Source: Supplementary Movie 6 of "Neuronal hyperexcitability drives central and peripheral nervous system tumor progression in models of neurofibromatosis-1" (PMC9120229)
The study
The authors culture neurons from mice carrying different Nf1 mutations, record their activity with multi-electrode arrays and calcium imaging, and test how drugs acting on ion channels or RAS affect them.

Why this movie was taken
It is the "before" recording of a before/after pair for lamotrigine, which the authors use as an HCN channel agonist (200 µM). It shows primary retinal ganglion cell (RGC) cultures from Nf1+/neo mice (one Nf1 copy disrupted by a neomycin cassette), with no lamotrigine yet. Cells were prepared from postnatal day 4-10 retinae, depleted of microglia, and grown for 10 days. They are loaded with the calcium dye Fluo-8 (grey; brighter when calcium rises). Single panel, wide-field imaging, ×10 objective. The methods give acquisition at 15 Hz and a 1 × 1 mm field at 2048 × 2048 pixels; whether this 300 × 300 pixel, 300-frame file keeps that rate and field is not stated. No clock or scale bar is visible in the frames supplied.

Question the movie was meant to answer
What calcium activity, if any, do individual Nf1+/neo RGC neurons show before lamotrigine is added?

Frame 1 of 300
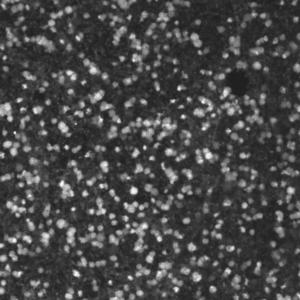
These are retinal ganglion cell neurons, taken from the early postnatal retina and grown for ten days, long enough to extend neurites and probably form synapses. When such a neuron fires, voltage-gated channels admit calcium. Fluo-8 brightens quickly, then fades as pumps and exchangers clear the calcium, so the dye reports spiking indirectly and more slowly than voltage.

Each cell has one disrupted Nf1 copy. Neurofibromin normally restrains RAS, and its loss alters excitability in several neuron types. HCN channels open on hyperpolarization and pass a depolarizing current; they help set resting potential and input resistance, so their effect on firing can go either way. This recording, without lamotrigine, asks how active the neurons are on their own.

The culture is dense: hundreds of dye-loaded, mostly rounded somata lie singly or in small clumps, over a faint mesh that is probably neurites. Dye retention suggests that most have intact membranes. Somata differ in brightness, including one especially bright cell in the close-up, but a single frame cannot separate high calcium from heavy dye loading, cell thickness or overlap. Nor can it identify ganglion cells among possible amacrine cells or glia. Activity would appear as individual somata brightening and then recovering, together if the network is coupled.

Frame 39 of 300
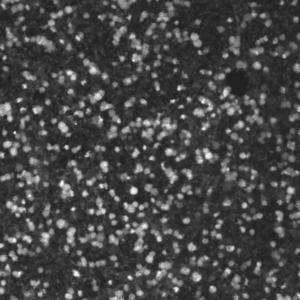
A sparse set of neurons is already bursting together. They are not the bright somata but small, dim, round cells scattered between them. About seventeen start the recording with raised calcium, fall back within roughly a second (at 15 Hz), rest, and then rise again between frames 30 and 38, so that frame 39 catches them at the peak of a shared burst. Somatic calcium signal climbs about 20-55% above rest. Cells on one side of the culture lead and those on the opposite side follow about half a second later, an order that fits excitation passing through re-formed synapses, although the movie does not show the connections.

At least two other dim cells rise at their own times, so not every active cell belongs to this network. The bright somata stay flat. A rise as large in absolute light as those in the dim cells would have stood out on them, so they are not bursting with the network, unless their dye is close to saturated.

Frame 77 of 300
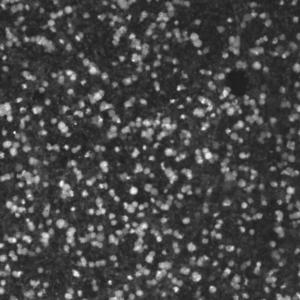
The shared burst collapses quickly and a smaller one follows. Calcium in each network cell stays above half of its peak for only about half a second (at 15 Hz), as expected when a short spike train ends and buffers, pumps and exchangers take over. Near frame 65 only about half of the network rises again, the cells that led the previous burst and the central group, while those on the far side stay at rest. Partial recruitment like this suggests that some cells were still refractory or that the drive was too weak to spread. By frame 77 the next burst is starting in both groups.

Other dim cells keep their own time. At least three give slower rises near frames 54, 60 and 71, each lasting about a second, which could be longer bursts or a different cell type, possibly glia. The bright somata hold steady and keep their rank, so their brightness reflects dye loading, thickness or sustained calcium over bursting.

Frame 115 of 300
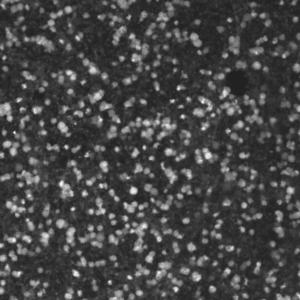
The network fires as a whole twice in this interval, near frames 80 and 112. The first burst is tight, with all seventeen cells rising within about 0.4 seconds (at 15 Hz). In the second, nearly all join but the order changes: a group on one side that led earlier now comes last, about half a second behind cells on the opposite side. A shifting origin argues against one fixed pacemaker cell and fits a recurrent network in which whichever cells recover first start the next burst. Between the two, a neighbouring pair fires alone near frame 100, and two cells outside the network rise near frames 91 and 103.

The bursts are about two seconds apart, far quicker than glutamatergic waves in the intact mouse retina, which are separated by about a minute (PMC4861735). Dissociation has removed that layered circuit, so this rhythm probably comes from intrinsic excitability and new synapses. HCN current could help to pace it, but nothing here tests that. The bright somata remain flat.

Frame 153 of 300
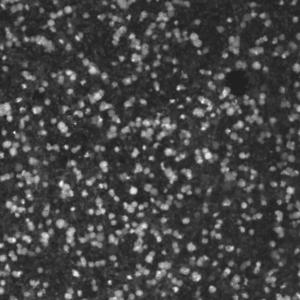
The network bursts again near frame 141, with sixteen of its seventeen cells taking part over about half a second (at 15 Hz). Two adjacent cells in the centre of the culture then fire a second time near frame 150, before their calcium has been cleared. Near neighbours in the network follow each other closely and often share these extra events, while distant members share mainly the large bursts, so coupling is probably strongest locally. One cell outside the network peaks at almost the same moment as the burst, although it has kept its own rhythm before.

The bright somata still show no transient. They have dimmed slowly and together, by about 7% since the start, as bleaching or slow dye loss would do; the network cells still give clear transients, so the dye remains responsive. The active fraction is small, roughly one cell in twenty of those visible. Loss of neurofibromin raises excitability in some other neurons, but whether it does so here needs a wild-type comparison.

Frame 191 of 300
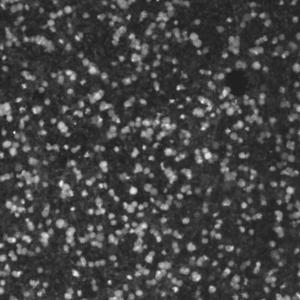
The network fires again, but more loosely. Cells on one side rise first, near frame 168, and most of the others follow between frames 174 and 182, so one burst breaks into local groups about half a second apart (at 15 Hz). Some of the early cells fire a second time with the later ones. This looks like two neighbourhoods starting separately and one re-exciting the other, although two partly independent groups would look the same. After it, the network is largely at rest by frame 191.

Depolarization block cannot explain these cells, because each returns to a low resting calcium between bursts. It remains possible for the bright, flat somata, along with weak synaptic drive, a non-neuronal identity, injury that leaves calcium raised, or dye too near saturation to report a rise. A depolarizing challenge such as high potassium would show which of them can still respond. Neither HCN current nor Nf1 loss can be assigned a role from this baseline.

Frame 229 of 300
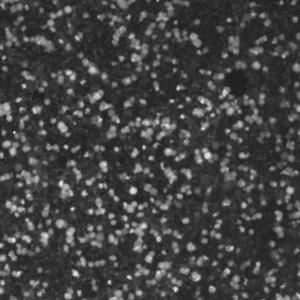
A patchy burst is followed by a full one. Between frames 193 and 206 about ten network cells fire, first on one side of the culture and then, more than half a second later (at 15 Hz), on the other, while the central cells stay at rest. Near frame 225 nearly the whole network rises, this time starting in the centre, with the cells that had rested among the leaders. That fits recovery from the previous burst setting who can lead the next. A cell outside the network gives a broad rise near frame 205, as it did once before.

This matters for the comparison to come. Shared bursts roughly two seconds apart leave clear room for a drug to reduce activity. If lamotrigine strengthens HCN current and so lowers input resistance, the bursts could shrink, but it also blocks voltage-gated sodium channels and has lowered interneuron firing that way (PMC4964560), so a reduction alone would not implicate HCN channels.

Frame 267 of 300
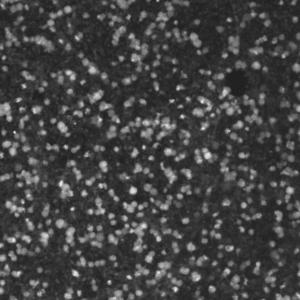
The network first fires locally and then almost completely. Near frame 245 only a cluster of neighbouring cells on one side rises, and the burst goes no further. Between about frames 257 and 268 sixteen of the seventeen cells fire, with onsets spread over about 0.7 seconds (at 15 Hz), starting in the centre. The same cells can therefore produce either a local or a culture-wide burst, which suggests a network near the threshold for spread, where recovery and synaptic strength decide the outcome.

The number of cells adds a second point. Hundreds of bright somata have given no transient in nearly 18 seconds, while this sparse set of dim cells has burst about nine times since the opening event. Activity is thus concentrated in few cells and not shared evenly across the population. Whether the active cells are ganglion cells, and the silent ones other types, injured neurons or overloaded with dye, is not marked here.

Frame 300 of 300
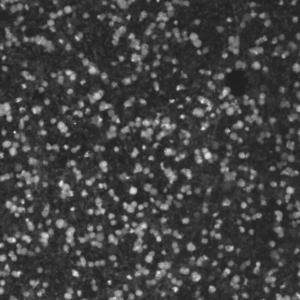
The network ends with a partial burst. Near frames 285 to 292 a little under half of its cells rise, those on one side first and the central ones after, while the opposite side stays quiet; calcium is back near rest by frame 300. Two dim cells outside the network also give slower rises, near frames 277 and 282.

The answer for this recording is therefore clear in kind: before lamotrigine, a small set of Nf1+/neo cells bursts spontaneously and together, about every two seconds at 15 Hz, while hundreds of brighter somata show no transient. Those somata have dimmed by about 12% in parallel, as bleaching or slow dye loss would do, with no sign of overload. Synchrony among separated cells points to re-formed synapses, but blocking glutamate receptors or gap junctions would be needed to prove it. Wild-type cultures are needed to judge the Nf1 effect, and the lamotrigine recording, ideally with a vehicle control, to judge the drug's effect.

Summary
Neurons admit calcium through voltage-gated channels when they spike, then clear it with buffers, pumps and exchangers, so Fluo-8 brightens and fades with each burst. HCN current shapes resting potential and input resistance, and neurofibromin restrains RAS, but this dye reports neither directly.

In this drug-free baseline of Nf1+/neo cells, two populations behave differently. About seventeen small, dim cells scattered across the culture burst together. They start with raised calcium, then share about ten further bursts, near frames 39, 65, 80, 112, 141, 178, 203, 225, 266 and 289, on average 28 frames apart (about 1.9 seconds at 15 Hz). Seven of these recruit fifteen or more of the cells; the others are partial. The signal rises about 20-55% above rest and each transient lasts about half a second at half height. The leading cells change from burst to burst, which argues against one fixed pacemaker. At least six more dim cells fire on their own, often more slowly. Hundreds of bright somata show no transient; they only dim in parallel by about 12%, which fits bleaching or slow dye loss.

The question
The movie answers this. Before lamotrigine, individual Nf1+/neo cells show repeated spontaneous calcium transients, largely synchronized, in a sparse set making up roughly one visible cell in twenty. The transients are easy to miss by eye because the active cells are dim at rest and stay dimmer than their silent neighbours even at their peak. Bright somata are silent to within about 3%, and a rise as large in absolute light as those in the dim cells would have been seen, unless the dye in them is near saturation. The frame rate is unconfirmed and cell identity is not marked. The paired recording of the same field with lamotrigine shows strong reduction: of this network only three central cells still burst clearly together. That cannot by itself separate HCN from sodium-channel effects, or the drug from time and bleaching without a vehicle control. An Nf1 effect needs wild-type cells.

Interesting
Firing belongs to dim cells and silence to bright ones. The pattern is clear; its cause is uncertain. Bright cells may carry raised resting calcium, be injured or non-neuronal, or hold too much dye. Ratiometric fura-2 imaging, a high-potassium challenge and RBPMS staining could separate these.

Network cells fire in near unison when close together (correlation about 0.97) and less so when far apart (about 0.4), and some bursts stay local. I am sure of the synchrony, well above chance for shifted traces, and less sure of its route. Glutamate-receptor and gap-junction blockers would test synapses against electrical coupling.

A rounded patch lacks both somata and the faint background mesh, and persists throughout. Cells may have detached or failed to adhere there, or an object may be blocking light. Its presence is clear; a biological origin is a guess. Phase contrast with tubulin and laminin staining would help.

